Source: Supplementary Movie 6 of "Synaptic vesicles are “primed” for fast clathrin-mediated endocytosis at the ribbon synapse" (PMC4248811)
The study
The authors isolate retinal bipolar cells from adult transgenic zebrafish and use total internal reflection fluorescence microscopy (TIRFM), which lights only a thin layer next to the surface membrane, to follow clathrin and synaptic vesicle membrane at the ribbon synapse when the cell is depolarized.

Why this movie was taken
It is a close-up of a pair of ribbons in the footprint of one living synaptic terminal, from a double transgenic fish. Red is ribeye-mCherry, marking synaptic ribbons (active zones). Green is clathrin light chain a-EGFP; it may be shown as relative change in fluorescence, as in a related movie, but this caption does not say. A puff of high-potassium solution depolarizes the terminal; a white square in the top left corner marks the stimulus (probably 3 s, not stated for this file). Single panel, no treatment. It plays at 2× real time; related movies were acquired at 20 Hz with every two frames averaged. No scale given.

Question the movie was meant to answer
Does the clathrin signal near the membrane change with depolarization, and if so when and where relative to the ribbons?

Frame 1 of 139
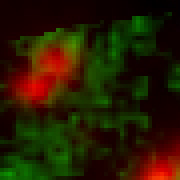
This is the membrane footprint of a bipolar cell terminal, the output end of a retinal neuron that signals with graded voltage rather than relying on all-or-none spikes. At each active zone a ribbon, built largely of ribeye, tethers glutamate-filled vesicles close to clustered L-type calcium channels. Depolarization opens these channels, and vesicles fuse beside the ribbon. The added membrane must then be retrieved; clathrin triskelia, recruited by adaptors, can assemble into coats that bud it back in, although bulk uptake has also been reported in goldfish bipolar terminals [PMC3934443]. High potassium will force release, testing whether clathrin gathers at the membrane, and whether at ribbons or away from them.

The terminal is still at rest, with no stimulus mark shown. Ribeye-mCherry marks two closely neighbouring ribbons and part of another site farther away. Clathrin light chain-EGFP is shown as relative change, dark where clathrin is at or below its resting average, so its weak patches are not a map of where clathrin is. The unscaled fluorescence of this same terminal shows clathrin filling the thin layer that TIRFM illuminates, ribbons included. The patches are small excursions above that pool, probably from clathrin diffusing or riding on vesicles, plus noise.

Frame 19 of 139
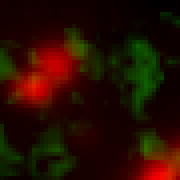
The terminal is still at rest, with no stimulus mark, and clathrin is not building up anywhere. Clathrin light chain-EGFP patches appear, change shape and vanish within a few frames. The signal covers the upper ribbon and then fades, drops to the resting average across nearly the whole close-up around frame 9, and returns in different places, including the membrane between the ribbon sites and the flank of the pair.

That near-simultaneous dip does not mean that clathrin left the membrane: in unscaled fluorescence this region is then only about 4% below its resting mean. It follows a fall of about 10% over the first ten frames elsewhere in the terminal, as bleaching would give. The turnover argues against the patches being individual coated pits, which last about a minute on average in other cells [PMC2731173]; clathrin diffusing or riding on vesicles through the illuminated layer, and noise, fit better. The ribbons hold position, but ribeye-mCherry appears to be one still reference image, so it cannot report their motion. A real response to depolarization would have to exceed this flicker and persist.

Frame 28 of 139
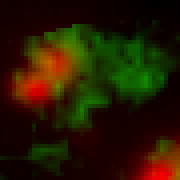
The terminal has now been depolarized, and clathrin is beginning to gather at the membrane, though it is too early to call this a lasting response. The stimulus mark fills frames 25 and 26 and is fading at frame 27. When it appears, clathrin light chain-EGFP is no stronger than at rest. By frame 28 the signal has thickened along the upper ribbon's flank, spread partly over that ribbon, and joined patches on the membrane toward the distant site. The lower ribbon's core and the distant site gain little.

High potassium has presumably opened calcium channels and triggered release beside the ribbons; clathrin may be gathering on the added membrane or arriving with vesicles. If frames are 0.1 s apart, as in the related movies, the mark lasts about 0.25 s and the gain starts within a few tenths of a second. The rest of the terminal does not brighten, which argues against the whole footprint simply pressing closer to the glass. Baseline flicker still contributes, and the patch between the ribbon sites persisted from rest, so not all resting signal is fleeting.

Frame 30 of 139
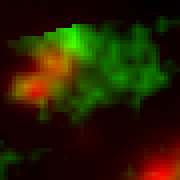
Clathrin is now concentrating beside the upper ribbon and more weakly over it, the first change that stands out from the resting flicker. The gain at the ribbon's outer flank, the side away from its partner, was already starting as the stimulus mark ended; it now roughly doubles over two frames, brightening in place and widening along the membrane. The upper ribbon itself rises with it, the lower ribbon a little, while the patch between the ribbon sites merely rearranges and the distant site gains nothing.

This placement suits recruitment at and just outside the release site, where fused vesicle membrane could spread and adaptors capture triskelia. Its start within a few frames of the stimulus fits prompt recruitment after release, though fusion itself is not visible here. The hotspot lies at the footprint's edge, where resting clathrin is partly low and relative change is exaggerated, but unscaled fluorescence there also rises by about a third to a half. The terminal shifts only very slightly at this time, too little to produce this. A clathrin-bearing vesicle or endosome entering the illuminated layer could look similar; persistence will help decide.

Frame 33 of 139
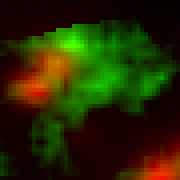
Clathrin is now accumulating over a wider area of membrane around the paired ribbons, not only at the first hotspot. That hotspot persists on the upper ribbon's outer flank but stops growing and shrinks slightly by the end. Meanwhile the weak clathrin patches on the membrane facing the distant site thicken, merge and brighten into a second focus. Fainter clathrin also appears beyond the lower ribbon, though it remains close to the resting flicker.

The second focus builds around patches already there rather than visibly travelling from the hotspot, which suggests that triskelia are being recruited from the cytoplasm at several places, probably where adaptors find newly added vesicle membrane. One passing endosome explains this broader rise less well, and a general settling toward the glass does too, since the rest of the terminal is not brightening. The upper ribbon's centre keeps part of the gain it made along with its flank, while the lower ribbon and the distant site still add little, so relative gain is larger beside the ribbons than over them. Individual coats cannot be resolved, and internalization is not shown.

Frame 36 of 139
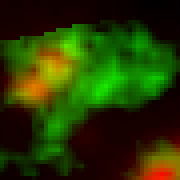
Clathrin is now rising across much of this close-up, including at the ribbons themselves. Clathrin light chain-EGFP increases frame by frame over both paired ribbons, most clearly the upper one, which has gained since the first hotspot formed, and by the end appears around the distant ribbon, whose ribeye-rich core still shows less. The focus between the ribbon sites keeps brightening, a patch farther from the pair strengthens, and signal beyond the lower ribbon thickens. The first hotspot instead dims, so the sites are not rising and falling together.

Across the rest of the terminal clathrin does not rise, so the response belongs to this neighbourhood of ribbons rather than to the whole footprint. Fused vesicle membrane and its proteins have probably spread from the release sites, letting adaptors recruit cytoplasmic clathrin at many places around them. The hotspot's dimming could mean uncoating, inward movement or flicker. The local character of the rise, more than the unequal changes, argues against general settling toward the glass; ribeye-mCherry is a still reference image and cannot help.

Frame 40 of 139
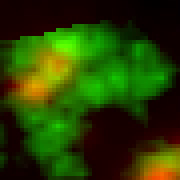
Clathrin is still increasing over this part of the terminal membrane, but now as the sum of local gains and losses rather than a rise everywhere. Clathrin light chain-EGFP brightens again and widens at the upper ribbon's outer flank, and the signal beyond the lower ribbon broadens steadily into membrane that had shown no gain. It also increases over the lower ribbon and into the distant ribbon's ribeye-rich core, so that site has joined only a few frames behind the pair. Meanwhile the focus between the ribbon sites dims and separates into two weaker patches, and the patch farthest from the pair fades slightly.

The hotspot's recovery corrects my suggestion that its dimming might mark uncoating or inward movement; it was more likely flicker or exchange of triskelia. The dividing focus may likewise be several unresolved clathrin clusters changing independently, with some clathrin leaving or spreading sideways. The delayed gain at the distant ribbon suggests that recruitment timing varies between active zones, perhaps with local release, which is not measured here.

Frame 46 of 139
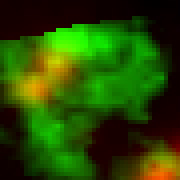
Clathrin reaches its overall maximum at the end of this interval, about 2 s after the stimulus mark appeared if frames are 0.1 s apart, and is strongest in a band of membrane beside the upper ribbon. Clathrin light chain-EGFP grows at the established outer-flank hotspot, while a separate patch brightens next to it, away from the ribbon, until the two nearly join. This suggests recruitment at neighbouring sites, probably as adaptors capture triskelia on vesicle membrane that has spread from the release site, although sideways movement of clathrin could contribute. The hotspot's persistence and growth make a briefly passing vesicle unlikely. Its stepped outer border is the edge of the terminal's footprint, where the illuminated clathrin itself ends.

Elsewhere, one of the two patches between the ribbon sites disperses and the other weakens, leaving more even signal, while clathrin beyond the lower ribbon condenses into brighter patches. The paired ribbons keep their gain: the upper one fluctuates around a high level, and the lower one climbs to its own peak just before the end. Recruitment therefore includes the active zones as well as their flank. No internalization is visible.

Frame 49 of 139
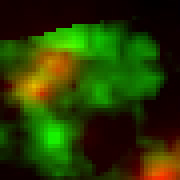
Clathrin is now concentrating at a new focus beyond the lower ribbon while declining over much of the remaining membrane. There, clathrin light chain-EGFP tightens into a compact spot rivalling the upper ribbon's flank, as the weaker patch beyond it fades. Triskelia are probably joining clathrin already gathered at this site, though sideways merging or a clathrin-bearing vesicle entering the illuminated layer would look similar. Resting clathrin is lower here than around the ribbons, so relative change exaggerates the spot; in unscaled fluorescence it gains less than a fifth over these frames. If frames are about 0.1 s apart, as in the related movies, this rise is too quick to be one pit assembling at the pace known in other cells, where pits last about a minute [PMC2731173].

The outer-flank hotspot persists but shrinks, its neighbour dims, and clathrin over the upper ribbon falls steadily while staying above rest. The near-joining of the flank patches was therefore a passing peak rather than sustained growth. These losses could reflect clathrin exchange, uncoating or flicker; the opposite changes argue against the whole footprint lifting away.

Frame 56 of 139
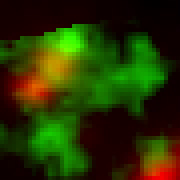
Clathrin is consolidating at one persistent site on the upper ribbon's outer flank while its distribution over the rest of the membrane keeps shifting. Clathrin light chain-EGFP there first narrows, then recovers into a compact peak in the same place, even as its neighbouring patch falls by more than half. This suggests a membrane domain that repeatedly captures triskelia, probably through adaptors on retrieved-vesicle cargo; a group of unresolved coats is likelier than one pit.

The focus beyond the lower ribbon dims within two frames, partly recovers, then stays broader and weaker. Its earlier tightening was therefore a brief peak, more like flicker or a passing clathrin-bearing vesicle than sustained coat assembly.

Farther from the pair, two patches brighten at slightly different times and join into a band, well inside the terminal's footprint, through either new recruitment or sideways spread. Clathrin returns over the upper ribbon and along the distant ribbon's border but falls at the lower ribbon, so these active zones are not changing in step. Internalization remains unproven.

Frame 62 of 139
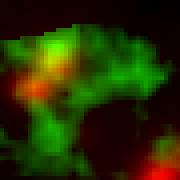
Clathrin is now building up over the upper ribbon, so the favoured membrane extends from its outer flank onto the active zone. Clathrin light chain-EGFP strengthens over the ribbon and along the flank's other end while the original flank peak declines, leaving an elongated focus spanning the flank and the ribbon's near side; by the end the ribbon too has begun to lose some. Because gain and loss overlap in time, triskelia may be exchanging among neighbouring, unresolved clusters, probably on spread vesicle membrane, or a cluster or clathrin-bearing vesicle may be sliding along it. This corrects my picture of one fixed capture site: the region persists, but its peak moves.

The focus beyond the lower ribbon brightens briefly and dims again, repeating its earlier flicker, while the band far from the pair largely holds. At the distant ribbon's border clathrin climbs to a second peak around frame 58 and then falls back. Clathrin thus remains at the membrane well after the stimulus mark, with local turnover but no demonstrated internalization.

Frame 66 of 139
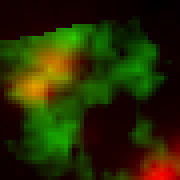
Clathrin is retreating from the elongated focus beside the upper ribbon, while some gathers over its lower partner. Clathrin light chain-EGFP falls over successive frames along the ribbon's near side, leaving a weaker peak farther out and along the flank, at the footprint's edge. The ribbon does not lose its gain: clathrin over it eases back to roughly its level before the last peak, still well above rest. Over the same frames clathrin rises over the lower ribbon and the gap between the pair, reversing the earlier loss there.

Triskelia may be exchanging with the cytoplasm or shifting among neighbouring clusters; a fall over about four frames (roughly 0.4 s, if timed like the related movies) could also be a clathrin-bearing vesicle leaving the illuminated layer, or flicker. Nothing visibly buds inward.

Beyond the lower ribbon the focus persists and broadens, and the band far from the pair thins only modestly. At the distant ribbon, clathrin along the border fades as a small patch appears slightly farther out. Overall, this membrane still holds more clathrin than at rest.

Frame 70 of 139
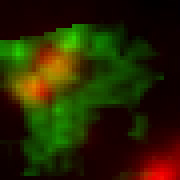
Clathrin is thinning from membrane far from the paired ribbons while staying concentrated on the upper ribbon's outer flank. Clathrin light chain-EGFP falls over successive frames in the far band, leaving a faint, even sheet, and the gain along the distant ribbon's border disappears, returning it to about its resting level. The flank hotspot tightens and brightens slightly in place, and a second focus rises farther along the same flank. Retention here probably reflects more vesicle cargo and adaptors to hold triskelia, while elsewhere they exchange back into the cytoplasm; the opposite changes argue against simple bleaching.

The gain over the lower ribbon and the gap between the pair peaks early, then recedes part of the way, so its last rise was another transient. Beyond the lower ribbon the focus weakens and stretches toward that ribbon. The far band's decline shows that its earlier persistence was not lasting, but uncoating, internalization and slow flicker remain indistinguishable.

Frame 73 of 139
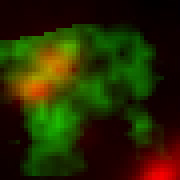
Clathrin is shifting away from the upper ribbon's outer flank and building up on membrane farther from the pair. Clathrin light chain-EGFP falls frame by frame at the flank hotspot, and the second focus along that flank fades mainly over the last two frames. Meanwhile, clathrin beyond the lower ribbon strengthens into a broad focus, the far band refills as a patchy arc, and the small patch near the distant ribbon grows in place; that ribbon's ribeye-rich core gains almost none.

Nothing visibly travels between these sites, so triskelia are probably exchanging through a shared cytoplasmic pool, with vesicle cargo and adaptors still on the membrane across the footprint. Slow flicker or clathrin-bearing vesicles could contribute.

The far band's recovery rules out bleaching as the main cause of its earlier loss, and together with the flank's dimming it weakens my suggestion that the flank retains clathrin better. Neither loss can be read as completed internalization.

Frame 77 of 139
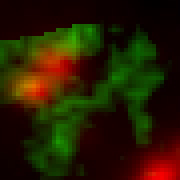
Clathrin is withdrawing from the upper active zone and the membrane around it, leaving separate clusters and a narrow strip above resting level. Clathrin light chain-EGFP falls over the upper ribbon, most of it in one frame, to only slightly above its resting level, and the membrane just inside the far band loses its gain too. Over the lower ribbon it concentrates on the outward-facing side for about two frames, then slips back. Fewer extra triskelia may now be held near this release site, through exchange, uncoating or inward movement of coats, but nothing visibly buds.

The broad focus beyond the lower ribbon thins almost at once, and its peak ends up smaller and farther from the ribbon, suggesting that neighbouring clusters turn over separately or that clathrin slides outward. Its earlier strengthening was therefore transient. On the upper ribbon's flank, one end dims while the end nearer the far band brightens in the last frames, so clathrin has not simply abandoned the flank, as I implied. The far band rearranges but persists, arguing against a footprint-wide loss of contact.

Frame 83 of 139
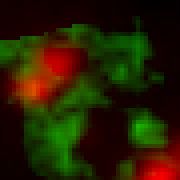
Clathrin is gathering in a patch on the side toward the distant active zone while its gain fades from the upper ribbon and flank. The patch survives the far band's break-up, then brightens and widens over the last frames into the strongest focus, about a third above its resting level, with a smaller patch appearing at the distant ribbon's border. The ribeye-rich core gains little, so triskelia are probably gathering on membrane outside that release site. This is not the site's first response: its border and core had already gained within a few frames of the paired ribbons. A clathrin-bearing endosome settling there could look similar.

Clathrin light chain-EGFP briefly recovers along the upper ribbon's flank, then falls, leaving the ribbon near its resting level; gain on the lower ribbon's outward side is equally brief. Beyond the lower ribbon, clathrin spreads into a broad focus.

The far band fragments and nearly loses its gain before its upper part refills, so my claim that it persists was wrong. Loss and return within a few frames fit exchange or flicker better than completed internalization.

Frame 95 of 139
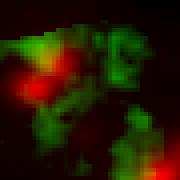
Clathrin is returning to the upper ribbon's outer flank while it drains from the membrane beyond the lower ribbon. At the flank, clathrin light chain-EGFP builds over most of the interval; its peak then moves from the far end of the flank onto the ribbon's near side. Beyond the lower ribbon the broad focus holds, even brightens, then drops within about two frames to a small remnant nearest that ribbon, whose own overlap faded earlier. The flank began gaining before this loss, so triskelia need not have moved between them; exchange with cytoplasm is simpler. The abrupt loss could be uncoating, inward movement or flicker.

Near the distant ribbon, the strong patch fades and partly recovers while clathrin grows along that ribbon's border and finally overlaps its edge. So the patch itself was transient, but the late gain beside this active zone continues. The flank's repeated refilling revives the idea of a favoured capture region, and corrects my suggestion that clathrin was leaving it.

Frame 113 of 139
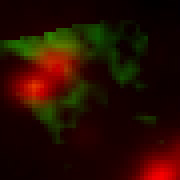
Clathrin signal is shrinking over most of the close-up, but this can no longer be read simply as clathrin leaving the membrane. The whole terminal has dimmed steadily, by about 40% since before the stimulus even away from the ribbons, as bleaching would give, and relative to that background this ribbon neighbourhood stays as clathrin-rich as it was at its peak. Beside the distant ribbon, clathrin light chain-EGFP narrows to a border that holds for most of the interval and then drops away over the last few frames, ending my claim of a continuing gain. The far band also thins and breaks up. How much of this is uncoating, inward movement of coats or bleaching cannot be separated.

Beyond the lower ribbon, clathrin first gathers nearer the paired ribbons, then falls to its resting level or below and partly returns, so that loss is not final. The upper flank dims, spreads over its ribbon, then briefly forms a bright peak at the end nearer the far band. This repeated refilling, against a dimming background, supports a favoured region with a shifting peak, although it lies at the footprint's edge, where slight movement of the terminal can mimic part of the change.

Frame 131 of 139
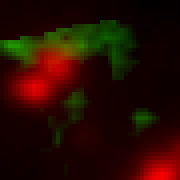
The upper ribbon's outer flank stays occupied while clathrin over the rest of the close-up fluctuates near or below its resting level. Clathrin light chain-EGFP briefly overlaps the lower ribbon, loses that gain early and does not regain it, while the flank remains filled throughout and brightens late at the end away from the far band. The terminal as a whole continues to look dim, so faintness here partly reflects bleaching and is not evidence that clathrin has returned to its resting pattern; against that background the ribbon neighbourhood still carries relatively more clathrin than before the stimulus.

Elsewhere clathrin mostly fluctuates. Beyond the lower ribbon its gain nearly vanishes, returns and weakens again; the far band gathers into a bright spot, collapses, hollows out and refills, so its thinning was not final. Only the small patch near the distant ribbon grows over the later frames, outside its ribeye-rich core.

Because the flank also held some clathrin at rest and lies along the footprint's edge, its persistence may partly reflect a standing preference, uneven contact with the glass or slight drift, rather than prolonged retrieval after depolarization.

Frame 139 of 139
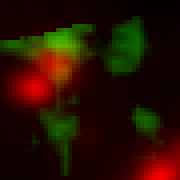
Clathrin is re-accumulating at the upper ribbon as the movie ends, so the response here has not simply decayed. Clathrin light chain-EGFP moves its peak from one end of the outer flank to the middle, extends over the ribbon, then partly withdraws while the flank peak holds. The lower ribbon shows no gain over rest, so these close neighbours still differ.

Beyond the lower ribbon, scattered remnants grow into a broad patch. The far band separates from the flank, hollows out and refills as an isolated patch, and the patch near the distant ribbon enlarges slightly outside its core. Triskelia are probably still exchanging with the cytoplasm at unresolved clusters, though flicker contributes.

Overall, clathrin began to rise within a few frames of depolarization at the upper ribbon and its flank, spread to the lower ribbon, the membrane around the pair and the distant ribbon, and peaked at frame 46; its later fading is partly bleaching. That fits recruitment to active zones after release, but neither fusion nor internalization was shown.

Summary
At a bipolar cell ribbon synapse, depolarization opens calcium channels, vesicles fuse near ribbons, and clathrin can help retrieve the added membrane. Clathrin light chain-EGFP fills this terminal's illuminated layer throughout; the close-up shows only its gain relative to rest, so dark membrane is at or below resting level, not empty. At rest (frames 1–24) the gain only flickered. The stimulus mark occupies frames 25–27. Clathrin began rising at the upper ribbon and its outer flank by frame 28, at the lower ribbon by frame 30, on membrane between ribbon sites (frames 30–36), and at the distant ribbon by frame 36. The total peaked at frame 46. Local gains and losses then shifted among sites as the signal faded, with the upper flank still occupied at frame 139.

Absolute times are uncertain. At 0.1 s per frame, as the related movies suggest, the mark lasts about 0.25 s, the peak comes about 2 s after its onset, and the movie lasts about 14 s. A 3 s stimulus would instead require about 1.2 s per frame.

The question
Largely answered for this terminal. Clathrin near the membrane does increase after depolarization: it exceeds resting flicker within about three to five frames of the mark's onset and reaches about three times its highest resting level at frame 46. The response is local. In unscaled fluorescence this neighbourhood rises by about a quarter while the rest of the terminal dims, and relative to the terminal average the early gain is greatest on the ribbons, then spreads to the membrane just around them. The distant ribbon joins a few frames after the pair. This suits prompt recruitment at active zones after release. Decay cannot be timed: the terminal dims by about 40%, probably by bleaching, and relative to its interior this region stays enriched to the end. One stimulus, three ribbon sites and strong flicker limit the conclusion; neither fusion nor internalization is shown.

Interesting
The upper ribbon's outer flank repeatedly refills (frames 30, 46, 70, 93, 111, 139). It may be a lasting capture region rich in adaptors. Its early gain is too large to come from the terminal's slight shift at the stimulus, but confidence in the late refilling is moderate, because it held clathrin at rest and lies at the footprint's edge, where contact and drift matter. Imaging AP-2 with a membrane dye over repeated stimuli would test this.

Neighbouring ribbons differ: the upper one rises before the lower, and at frame 139 only the upper shows gain; the distant ribbon gains by frames 36–46 and its border again near frame 58. Local calcium entry or release may differ. Confidence is low with three sites; imaging calcium or vesicle fusion at each ribbon alongside clathrin would test it.

Membrane between ribbon sites gains strongly by frame 36, around patches already present. Vesicle proteins may spread from active zones, or vesicles may fuse away from ribbons. The gain is fairly certain, its cause is not. Tracking a pHluorin-tagged vesicle protein with clathrin could separate these, and photobleaching clathrin would test exchange with cytoplasm.

